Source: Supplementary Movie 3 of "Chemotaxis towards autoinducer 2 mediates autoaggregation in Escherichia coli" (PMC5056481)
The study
The authors film E. coli cells clumping in liquid suspension and test whether swimming, chemotaxis, surface adhesins and the signal molecule autoinducer 2 play a part in it.

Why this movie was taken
It belongs to the time-course description of clumping and shows the wild type (W3110) at a late time, about 80 min; other movies cover the first 20 min and 210 min. In these experiments cells generally carried a Dam plasmid that keeps the adhesin antigen 43 switched on; the caption says only "wild type". Cells were grown at 37 °C, resuspended in tryptone broth (OD600 0.5 for the kinetics) and filmed in a closed channel at room temperature. Phase contrast, ×10 objective, single panel, no fluorescent marker; cells and clumps look dark. Recorded at 1 frame per 2 s, played at 5 fps. No clock or scale bar; the stated field is about 1.2 × 0.72 mm. In the analysis, single cells averaged about 10 px² and objects above 50 px² counted as aggregates.

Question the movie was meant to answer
At this stage, what do individual aggregates and the cells around them do over time, and does aggregate size change or stay constant?

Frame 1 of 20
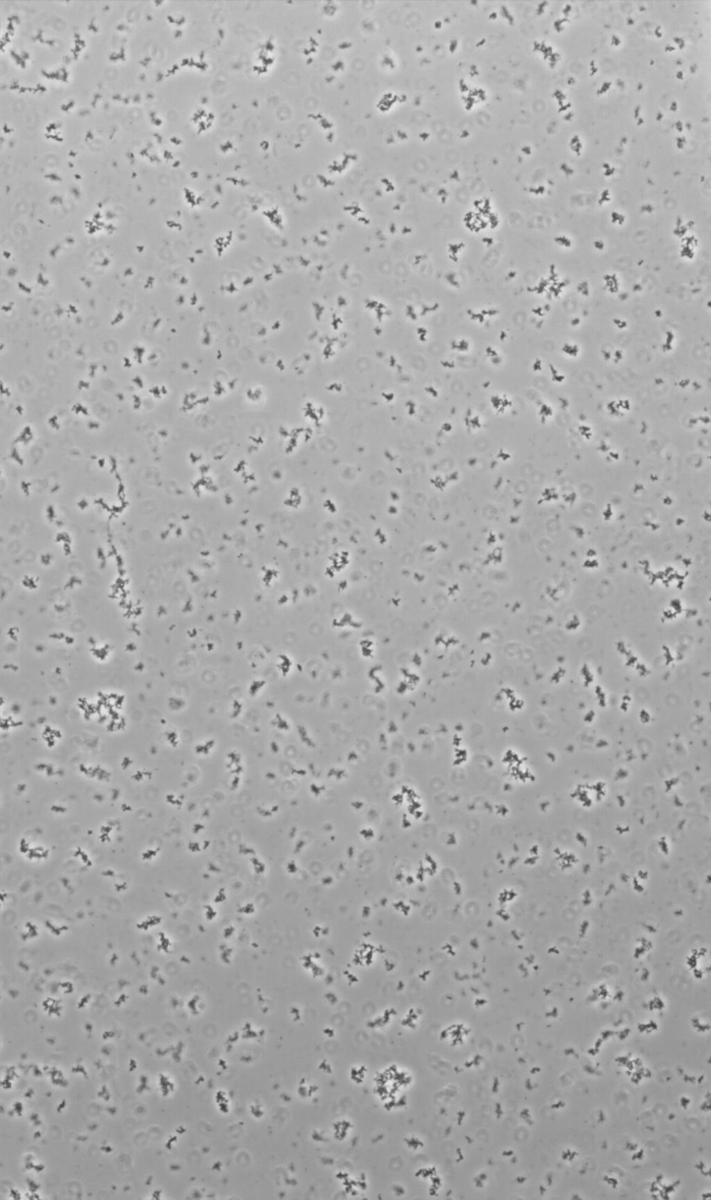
These wild-type E. coli are sticking to one another in suspension, and by about 80 min they have formed a mixed population of single cells, small clusters and a few large aggregates. From other work, the main glue is probably antigen 43, an outer-membrane autotransporter whose copies on neighbouring cells bind each other when the surfaces touch. Contact has to come first: flagellar swimming raises the collision rate, and chemotaxis toward autoinducer 2, a signal the cells secrete and sense, could draw cells toward clumps. Aggregate size would then reflect the balance between cells or clusters joining and cells leaving, which the next 40 s or so can test.

The aggregates here are open and branched, with gaps and ring-like arrangements, and the largest compact ones are roughly 40 µm across. That suggests cells and small clusters stuck where they met, with little rearrangement into tight packing. One strand-like assembly is much longer, perhaps small clusters linked end to end. Many small clusters and specks of about single-cell size lie between them, so aggregation has not gathered everyone into large clumps. Blurred rings are probably cells at other depths. A single frame cannot show who is swimming, or whether growth has stopped.

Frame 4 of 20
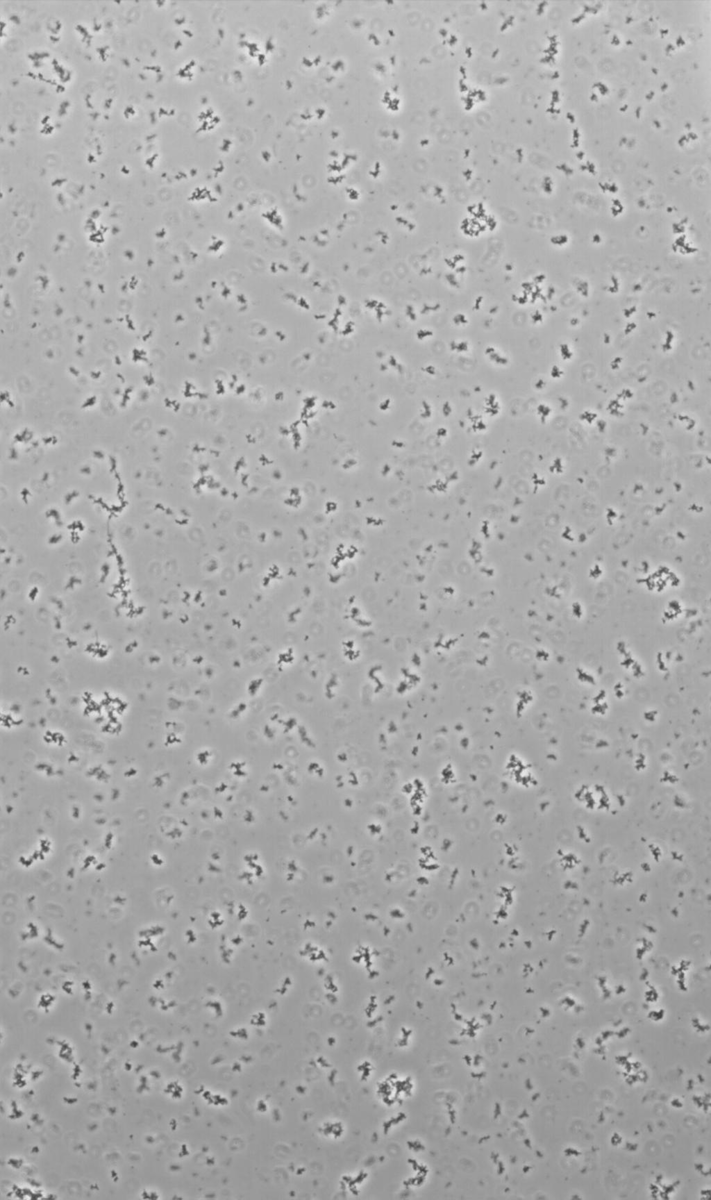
The clusters are still being actively moved around, but this reshuffling has not visibly enlarged the biggest aggregates. Over these 6 s many small and medium clusters shift or turn, and their outlines change from one 2 s sample to the next. Neighbours do not share one direction, which argues against simple flow through the channel. Thermal motion alone should displace a roughly 10 µm cluster by only about a micrometre in this time, so swimming cells, whether attached or passing by, are probably pushing the clusters.

The largest aggregates stay near their starting places, although some change outline, through rotation or shifting of loosely held parts. The long strand keeps nearly the same shape and position, so it has probably settled on or stuck to the channel surface.

Some small clusters come close or overlap, but at this resolution I cannot separate adhesion from brief contact or passing at different depths. Six seconds is too short to call aggregate size constant.

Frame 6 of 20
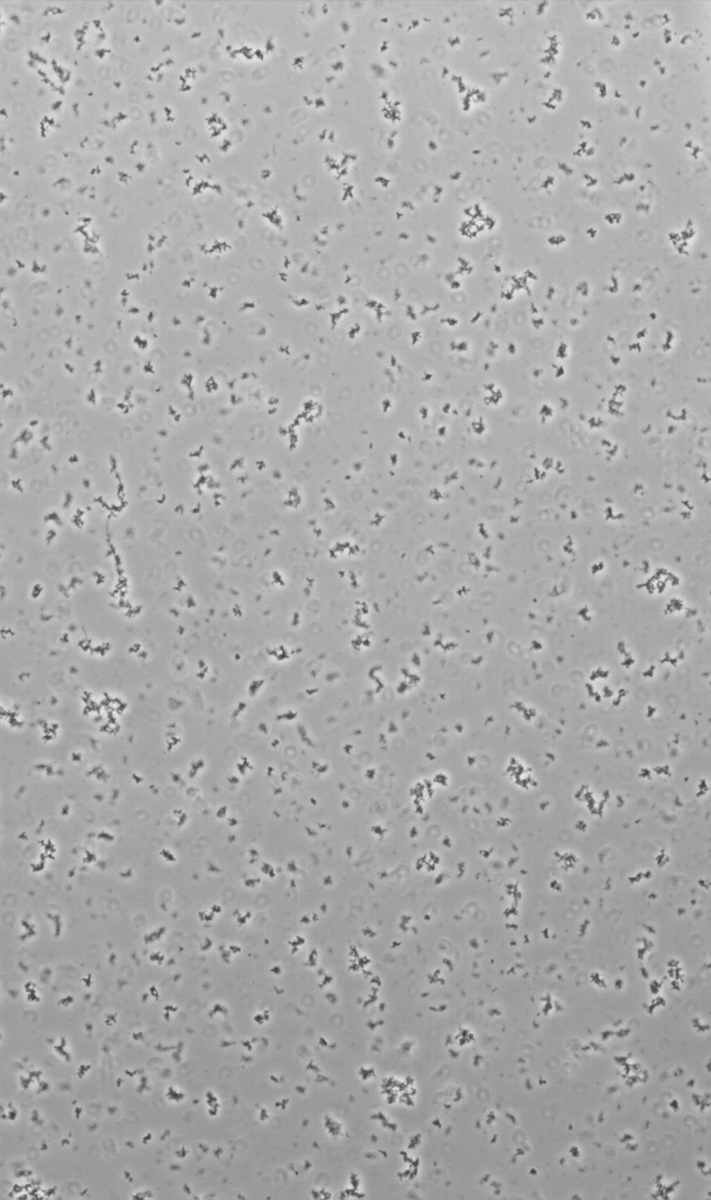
Clusters are now both coming together and coming apart, so the aggregates look like a population exchanging parts rather than one that only grows. In the lower left, one medium cluster stretches out and then lies as several separate pieces, and nearby a rod-like piece stays put while the cluster beside it moves about 10 µm away. Elsewhere, a small cluster closes steadily on a medium one until they nearly touch, and on the right several small clusters draw into an open ring.

The separations suggest weak, few-contact junctions, which swimming cells in either piece could probably pull apart. Antigen 43 bonds would hold better where many cells touch, perhaps explaining why the large compact aggregates persist almost unchanged. Some apparent joins and splits may still be clusters overlapping at different depths, and whether new contacts hold needs later frames. The largest aggregates show no clear net growth, and the strand remains fixed.

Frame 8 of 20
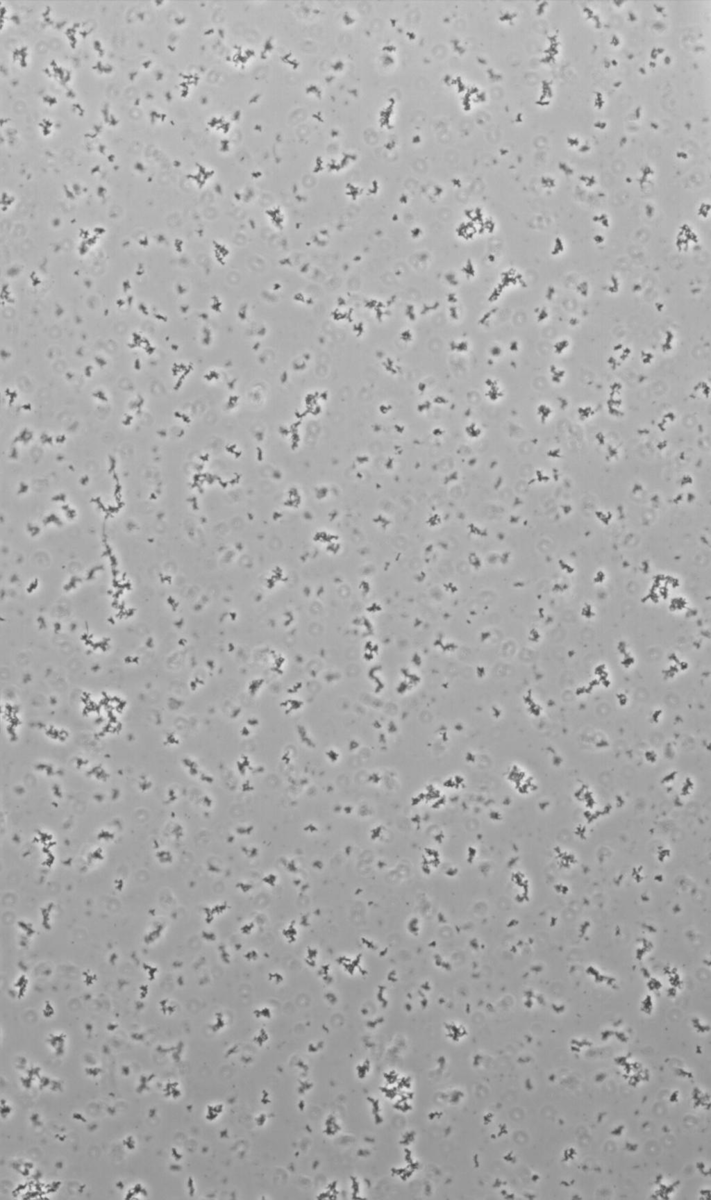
Clusters keep trading contacts, and the loose assemblies bend and turn, including one of the largest. Near the lower centre, a branched cluster trailed by a string of small pieces loses that string within 2 s and stays apart from it at 4 s. In mid-field, a vertical chain moves down to a curled cluster until the two lie almost end to end, possibly a new junction. The large arch-shaped aggregate at the right edge of the field curls down toward a compact neighbour that stays put, roughly halving the gap from about 13 to 6 µm.

The open ring on the right, which I read as clusters gathering, becomes a diagonal branched chain within one sample, so it may have folded or turned edge-on, and I should not count it as a lasting join. Another medium aggregate swings from upright to nearly horizontal and looks stretched out. Such flexing fits narrow junctions acting as hinges, probably under forces from swimming cells.

Because rotation alone changes a cluster's projected outline, a brief apparent gain in area is not growth. The arch also changes shape without darkening more of the field, so this is rearrangement. The other large aggregates and the strand show no clear net change, consistent so far with joining and loss nearly balancing.

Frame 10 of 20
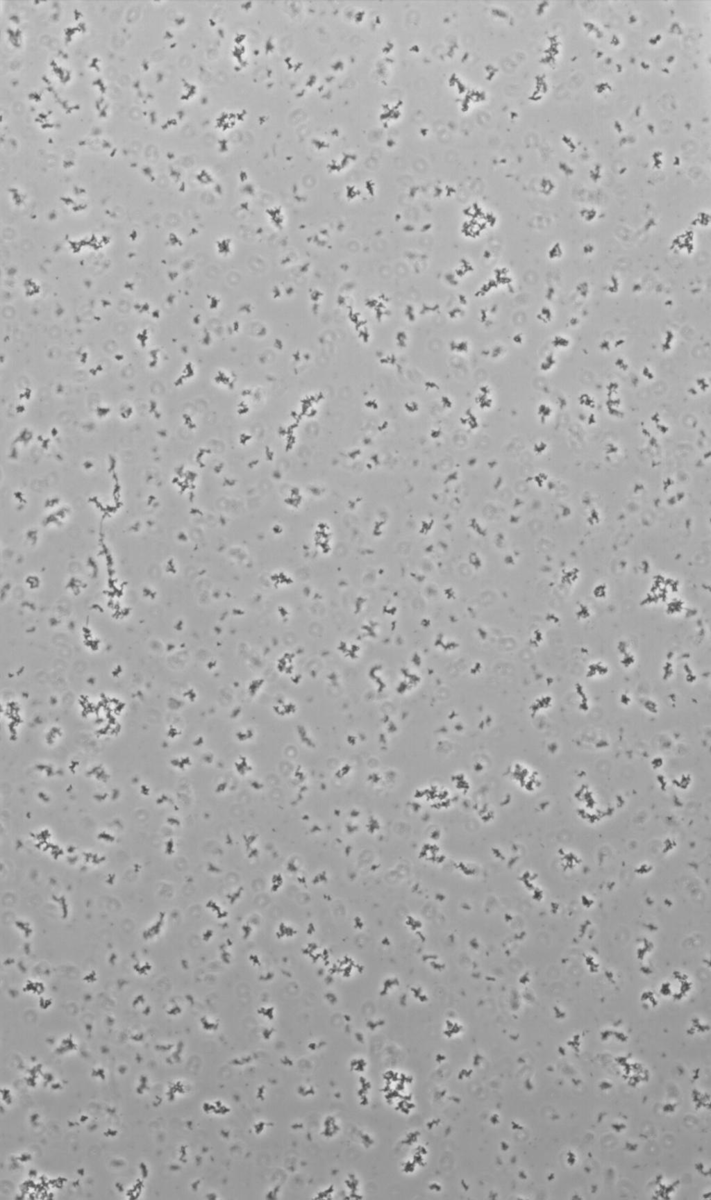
The aggregates are still swapping pieces, and loss again roughly offsets gain over these 4 s. The mid-field junction I called possibly new did not hold: the vertical chain has broken up or dispersed, while the curled cluster beneath it stays in place, so that close approach was either a weak bond or no bond. On the right, a branched aggregate separates into two pieces. Meanwhile, two small clusters right of centre close steadily until they nearly touch, and two near the lower centre line up with almost no gap. Meeting is therefore frequent, but lasting attachment probably needs enough cell surface in contact for many antigen 43 bonds.

A ladder-like aggregate left of mid-field turns steadily through about a quarter circle without falling apart, which suggests its internal contacts withstand the same kind of forces, probably from swimming cells. The largest aggregates persist without clear growth. The strand's lower end shifts slightly while its upper part stays fixed, so it may be anchored only in places.

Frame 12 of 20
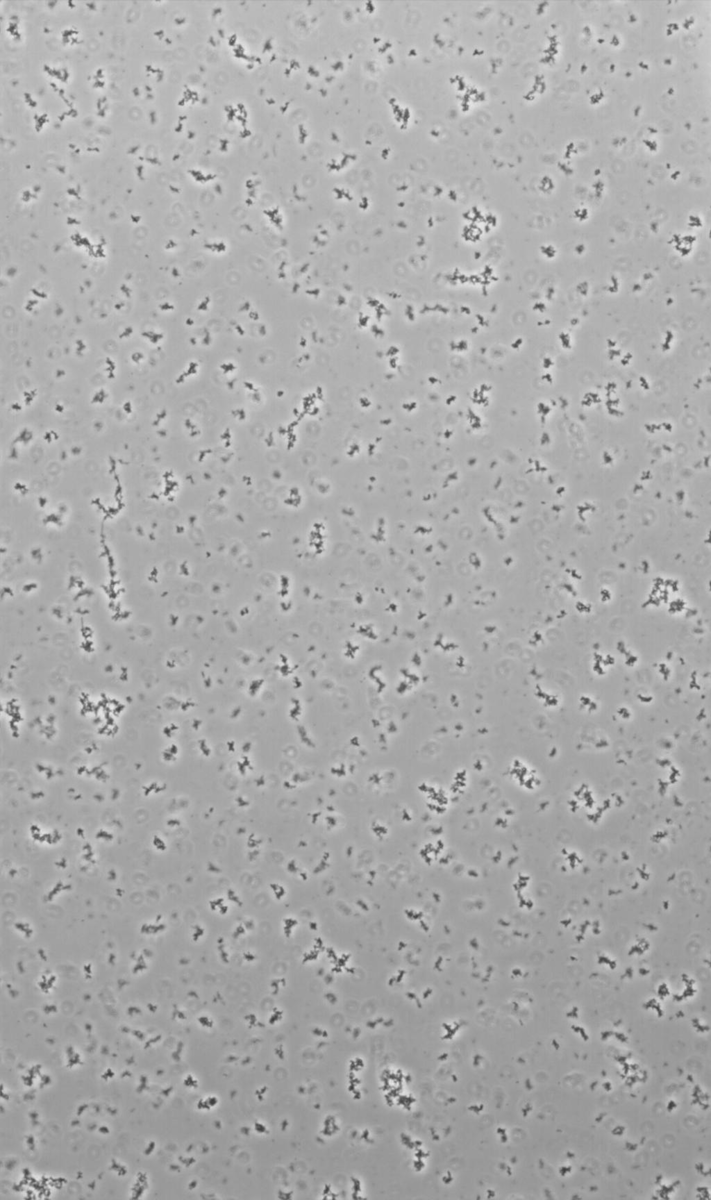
Joining and loss still run side by side, and one encounter now looks more like real attachment. Beneath the large compact aggregate in the upper right, a small cluster closes on a branched neighbour within 2 s, and at 4 s the two lie as one continuous, comb-like assembly. A swing in orientation could exaggerate the fit, so it needs to persist. Left of it, a branched chain and an adjacent cluster draw into an open ring at 2 s, but only smaller, separated pieces remain at 4 s, so that contact was weak or just an overlap in depth. In the lower left, an arc-shaped aggregate loses its trailing string of pieces.

The large aggregate at the right edge, which has curled up from an open arch, now lies within a few micrometres of its compact neighbour, so the pair looks like a single mass. Its cells may be gaining contacts by folding, and if the neighbour binds, two aggregates will have become one without any new cells arriving.

The diagonal aggregate in the upper middle keeps its thin waist throughout, so narrow junctions do not always fail; this one may be shielded by resting on the channel surface. Other large aggregates keep their size, which still suggests a near-balance of gain and loss, though 22 s cannot rule out slow growth.

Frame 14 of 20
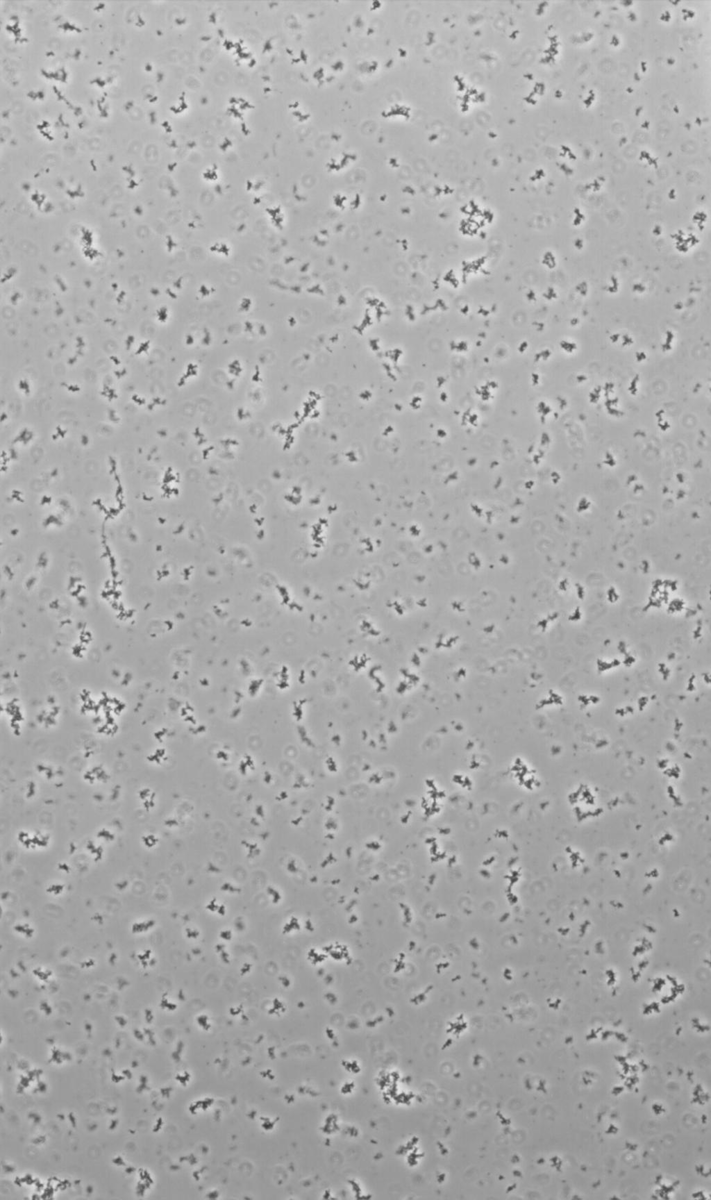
The aggregates are still both joining and splitting, and the comb-like assembly I read as probable attachment did not last. Beneath the large compact aggregate in the upper right, it breaks into a branched piece and a smaller cluster within 2 s, and they remain distinct at 4 s. Beside the large aggregate at lower centre, an upright column likewise becomes two short pieces, so the loss is not confined to single cells.

Gains offset this: right of centre, two neighbouring clusters draw into one assembly, and near the lower right two pieces form a hooked arc. Both still look joined in the following sample, though that is only 2 s of evidence for adhesion. A two-part cluster at lower centre swings from diagonal to horizontal and looks more compact, probably by folding rather than gaining cells.

The large aggregates, the thin-waisted one and the strand persist without clear growth. Size therefore looks roughly steady through exchange of parts, probably because swimming brings clusters together and also strains weak antigen 43 contacts.

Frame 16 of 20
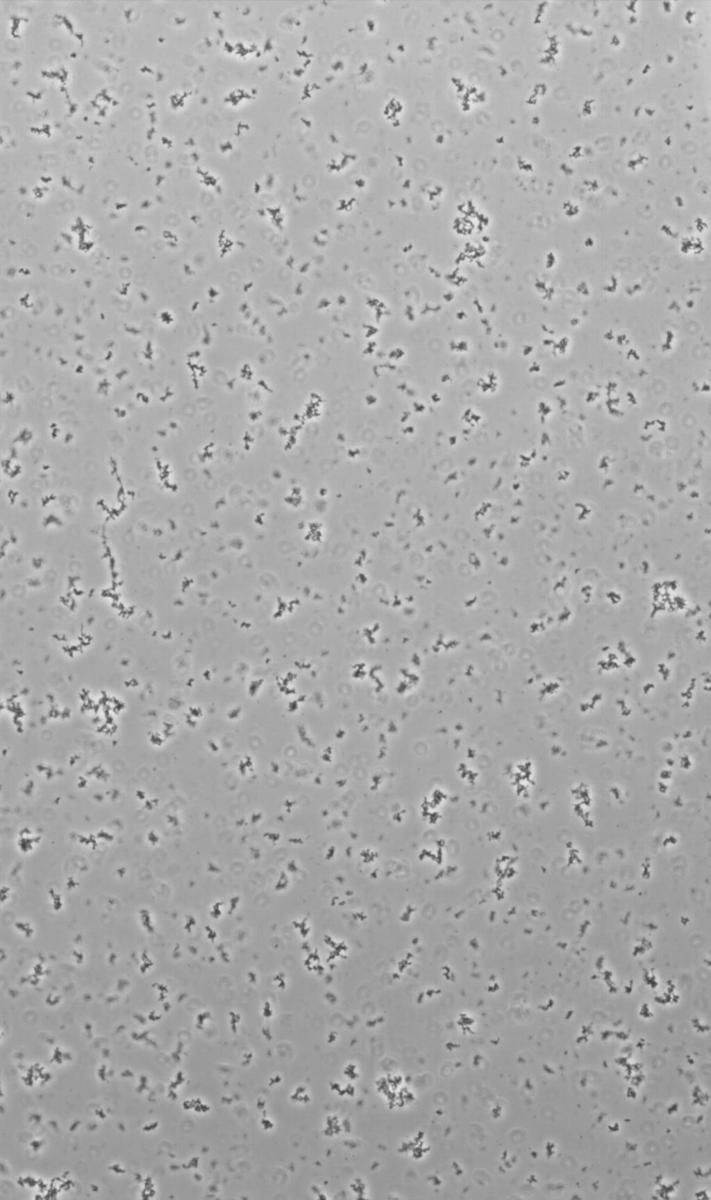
The aggregates keep hinging and re-meeting, and a junction that had held now fails. The diagonal aggregate in the upper middle, drawn out along its thin waist at 26 s, shows a gap there at 28 s, and a gap remains at 30 s although the two tips lie close. Its lower part stays in place, so only the upper part may be free to move and pull on the link. A link out of focus could still join them.

In the upper right, the branched piece and smaller cluster that I said had come apart line up again within 2 s, and by 4 s the branched piece lies almost against the large compact aggregate. Pieces that separate can therefore meet again, although touching is not yet binding. At the right edge, the curled aggregate and its compact neighbour now show no clear gap at 30 s, the strongest candidate so far for two aggregates consolidating.

At lower centre, the two-part cluster that looked more compact reopens into a V, with a small neighbour close to one arm, which supports folding rather than growth. The ring-like aggregate to its upper right becomes narrow and upright, by turning edge-on or unfolding, and remains coherent.

One aggregate has split while another may have gained a neighbour, so near-steady size over 30 s need not mean that each aggregate is unchanged.

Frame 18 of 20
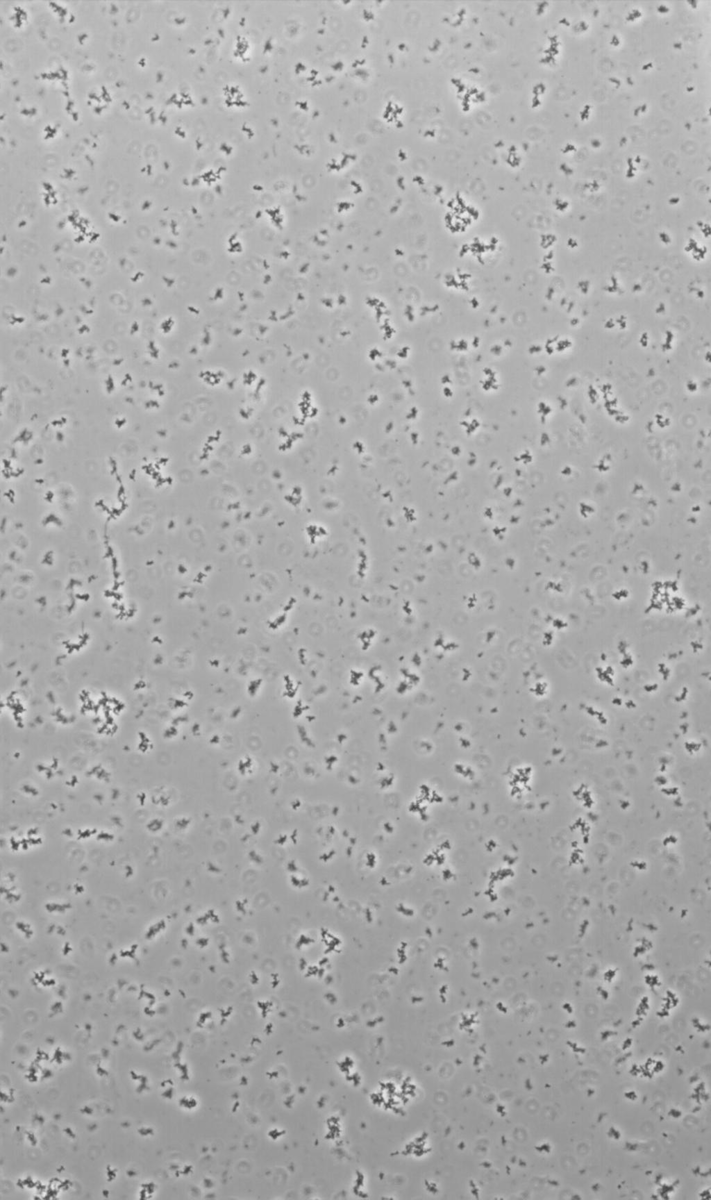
The aggregates are still flexing and exchanging pieces, and the weak points are mostly narrow junctions. At lower centre, the V-shaped cluster curls with its small neighbour into an open ring by 2 s, but by 4 s its two arms are separated by a gap. The hinge has therefore probably failed, unless the link lies out of focus. The formerly ring-like aggregate to its upper right, which became narrow and upright, splits within 2 s, and its lower half moves away while the upper half stays. Its narrowing was therefore probably unfolding along a weak link, at least in part.

The two halves of the diagonal upper-middle aggregate also remain apart, with the upper one turning upright while the lower one holds its place, which supports a true break at the waist.

Beside the large lower-centre aggregate, the two short pieces look like one column again, so that loss was either reversible or just a change in orientation. In the upper right, the branched piece swings to lie crosswise but stays close beneath the compact aggregate, a prolonged contact without proof of bonding.

The biggest aggregates and the strand persist without clear growth, which still fits rough balance between adhesion and breakage, probably driven by swimming cells.

